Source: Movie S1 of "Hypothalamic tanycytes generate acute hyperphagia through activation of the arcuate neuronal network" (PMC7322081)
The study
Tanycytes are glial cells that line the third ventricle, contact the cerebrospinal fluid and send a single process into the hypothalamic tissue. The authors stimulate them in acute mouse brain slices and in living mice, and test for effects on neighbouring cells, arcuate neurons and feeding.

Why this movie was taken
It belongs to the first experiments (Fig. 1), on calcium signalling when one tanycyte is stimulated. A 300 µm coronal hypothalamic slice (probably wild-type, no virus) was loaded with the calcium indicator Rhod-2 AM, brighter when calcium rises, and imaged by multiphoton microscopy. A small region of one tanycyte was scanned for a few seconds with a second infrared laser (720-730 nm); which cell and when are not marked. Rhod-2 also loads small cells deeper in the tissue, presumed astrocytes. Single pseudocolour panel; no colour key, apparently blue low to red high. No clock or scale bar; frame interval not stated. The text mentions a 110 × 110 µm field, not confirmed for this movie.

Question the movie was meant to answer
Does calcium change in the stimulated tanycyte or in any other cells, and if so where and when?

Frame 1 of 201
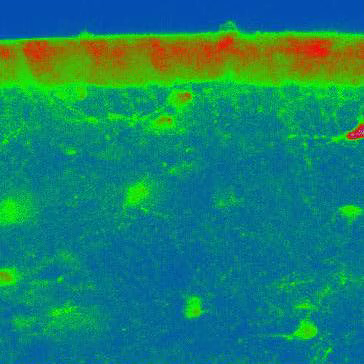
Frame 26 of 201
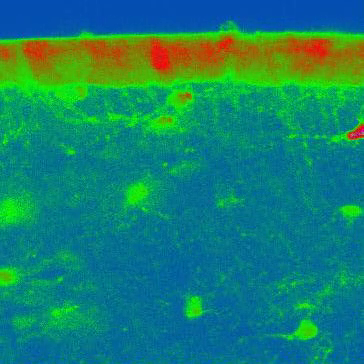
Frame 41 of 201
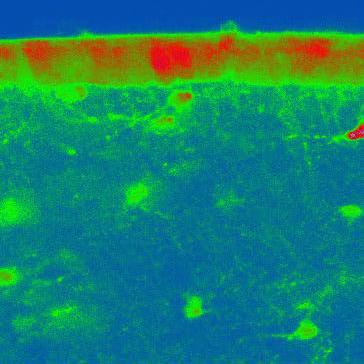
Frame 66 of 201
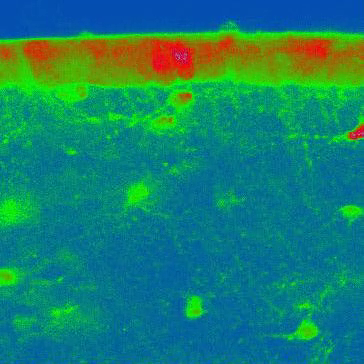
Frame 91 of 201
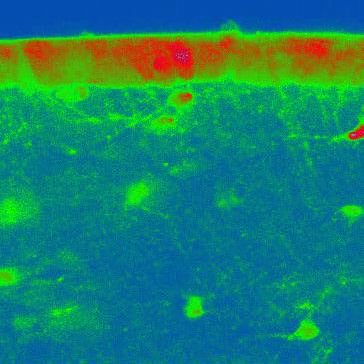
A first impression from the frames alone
A small cell under the layer steps up almost at once, ahead of the tanycytes between it and the target. Seen: this cell brightens in one step at frame 27 (frame-by-frame notes), stays raised at frames 29-52, then decays close to rest by the end. The tanycytes between it and the first cell rise only faintly at that time, and the territory next to the first cell rises much later. The two small cells directly beneath are nearer but show no step. Established: tanycytes can release ATP, and connexin 43 couples them to each other and to nearby astrocytes. Inference: the signal either skipped the visible cell bodies, for example by released ATP acting on a sensitive cell or by thin processes, or crossed them as a messenger below their own release threshold. Distance alone does not choose the responder. A coincident spontaneous event is possible in one trial.

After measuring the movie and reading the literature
One glial cell answers a tanycyte within seconds
In one recording, one small cell about 26 µm from a laser-stimulated brain-lining cell brightened abruptly about eight seconds later, while a faint rise spread through the lining cells between them; the cause was not tested.

This rests on one cell after one stimulus. The tests that would show cause (repeats, blank-tissue stimulation, blocking P2 receptors or gap junctions, identifying the cell) cannot be run on these files, and neither of the two sister movies gives a clean repeat.

What is seen. The stimulated tanycyte dips for one frame at 21 and then brightens. A small cell beneath the layer, about 26 µm to the left, brightens abruptly over frames 26-27 (half-rise 26.3), stays bright for tens of frames and returns to its starting level. Apart from its attached dim disc it is the only one of 13 small-cell regions that steps, and the largest change of 1053 parenchymal windows. Shift, scattered light and compression do not explain it. Neither of two nearer cells steps; one drifts upward from before the stimulus, so a slow response there cannot be ruled out.

The claim that it runs ahead of the tanycytes between is only partly right. Layer 8-17 µm from the target rises 1.1 frames before the cell. Layer next to the cell rises at the same time on its ventricular side, but 2.5 frames later on its deep side. All seven bins on that side rise weakly, broadly in order of distance (rho 0.89), though three of six adjacent pairs are inverted. Spread to the right is weak. Thus the signal did not skip the layer, but the cell beat its closest deep portion.

The paper's dataset gives delays in multiples of 1.566 s, which I take as the frame interval. The delay is then about 8 s and the speed about 3.1 µm/s. The same dataset lists 76 responding cells, 10 with delays under 9.4 s and all at 23 µm or more, so fast distant responses are already in print. No row matches this cell. In Fig. 1A it brightens between 81 and 106 s, unmarked.

Cause is untested. The speed resembles the 3.6 µm/s ATP wave, which favours released ATP; Cx43 coupling or an unseen process remain open. Coincidence is unlikely, about 12%, but possible: Movie S2 contains spontaneous events.

Verdict: a genuine, unmarked case of a reported response. What is left as new is its timing relative to a faint early rise in the layer, in a single recording.

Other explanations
1. Gap-junction spread. FOR: Cx43 couples tanycytes with each other and with astrocytes; layer at x105-135 precedes the cell by 1.1 frames. AGAINST: nearest deep layer lags the cell by 2.5 frames, and the cell's rise is far larger in display units. Not excluded; about 30% given evoked.
2. Thin process from T1 or an unseen tanycyte to the cell. FOR: explains selectivity and the lag of the nearest deep layer. AGAINST: no such process is visible. Untestable here; about 15% given evoked.
3. Coincident spontaneous event. FOR: single trial; S2 has a pre-stimulus tanycyte event and repeating cells. AGAINST: only step in 13 regions over 201 frames; one randomly timed event falls within 6 frames after the stimulus with p about 0.03 (own arithmetic, chosen after seeing the event). About 12%.
4. Glow, shift, focus or codec. AGAINST; different time course and cell-shaped change. About 3%.
5. Step size exaggerated by the green-to-red change. FOR: baseline 260 lies at that transition. AGAINST as to existence: brightening also visible in Fig. 1A with another colour map. Size stays uncertain.

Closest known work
PMC7322081 (source, opened): nearest. Same phenomenon, with individual delays and distances for 76 cells that include equally fast responses. Left as new: this particular cell in S1, and its order relative to the faint layer rise.
PMC5681271 (opened by passages): stimulated tanycytes release ATP; ATP wave 3.6 µm/s into parenchyma. Different stimulus; no single astrocyte timed.
PMC6275304 (opened by passages): Cx43 tanycyte-tanycyte and panglial coupling. No calcium timing.
PMC3605593 (review, opened by passages): proposes gap junctions at short range, ATP diffusion at longer range.
PMC5363357, PMC7818493: search abstracts only.

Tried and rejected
First regions used display coordinates and missed the cell; corrected in a check. Shift, codec hold, lumen scatter and neighbouring parenchyma: none explains the step. 'Ahead of all tanycytes between': rejected by the paired test. Strictly distance-ordered front: narrowed, 3 of 6 adjacent pairs inverted. Per-10-px fits often unconstrained, and the apical x60-80 fit too (23.4, interval 19.7-27.5): not used. S2 early cell as replicate: rejected as confounded. Search for the cell in the Fig. S2 values: no match. No paper found timing a sub-layer astrocyte against the layer (searches 23-25, 29, 30, 36).

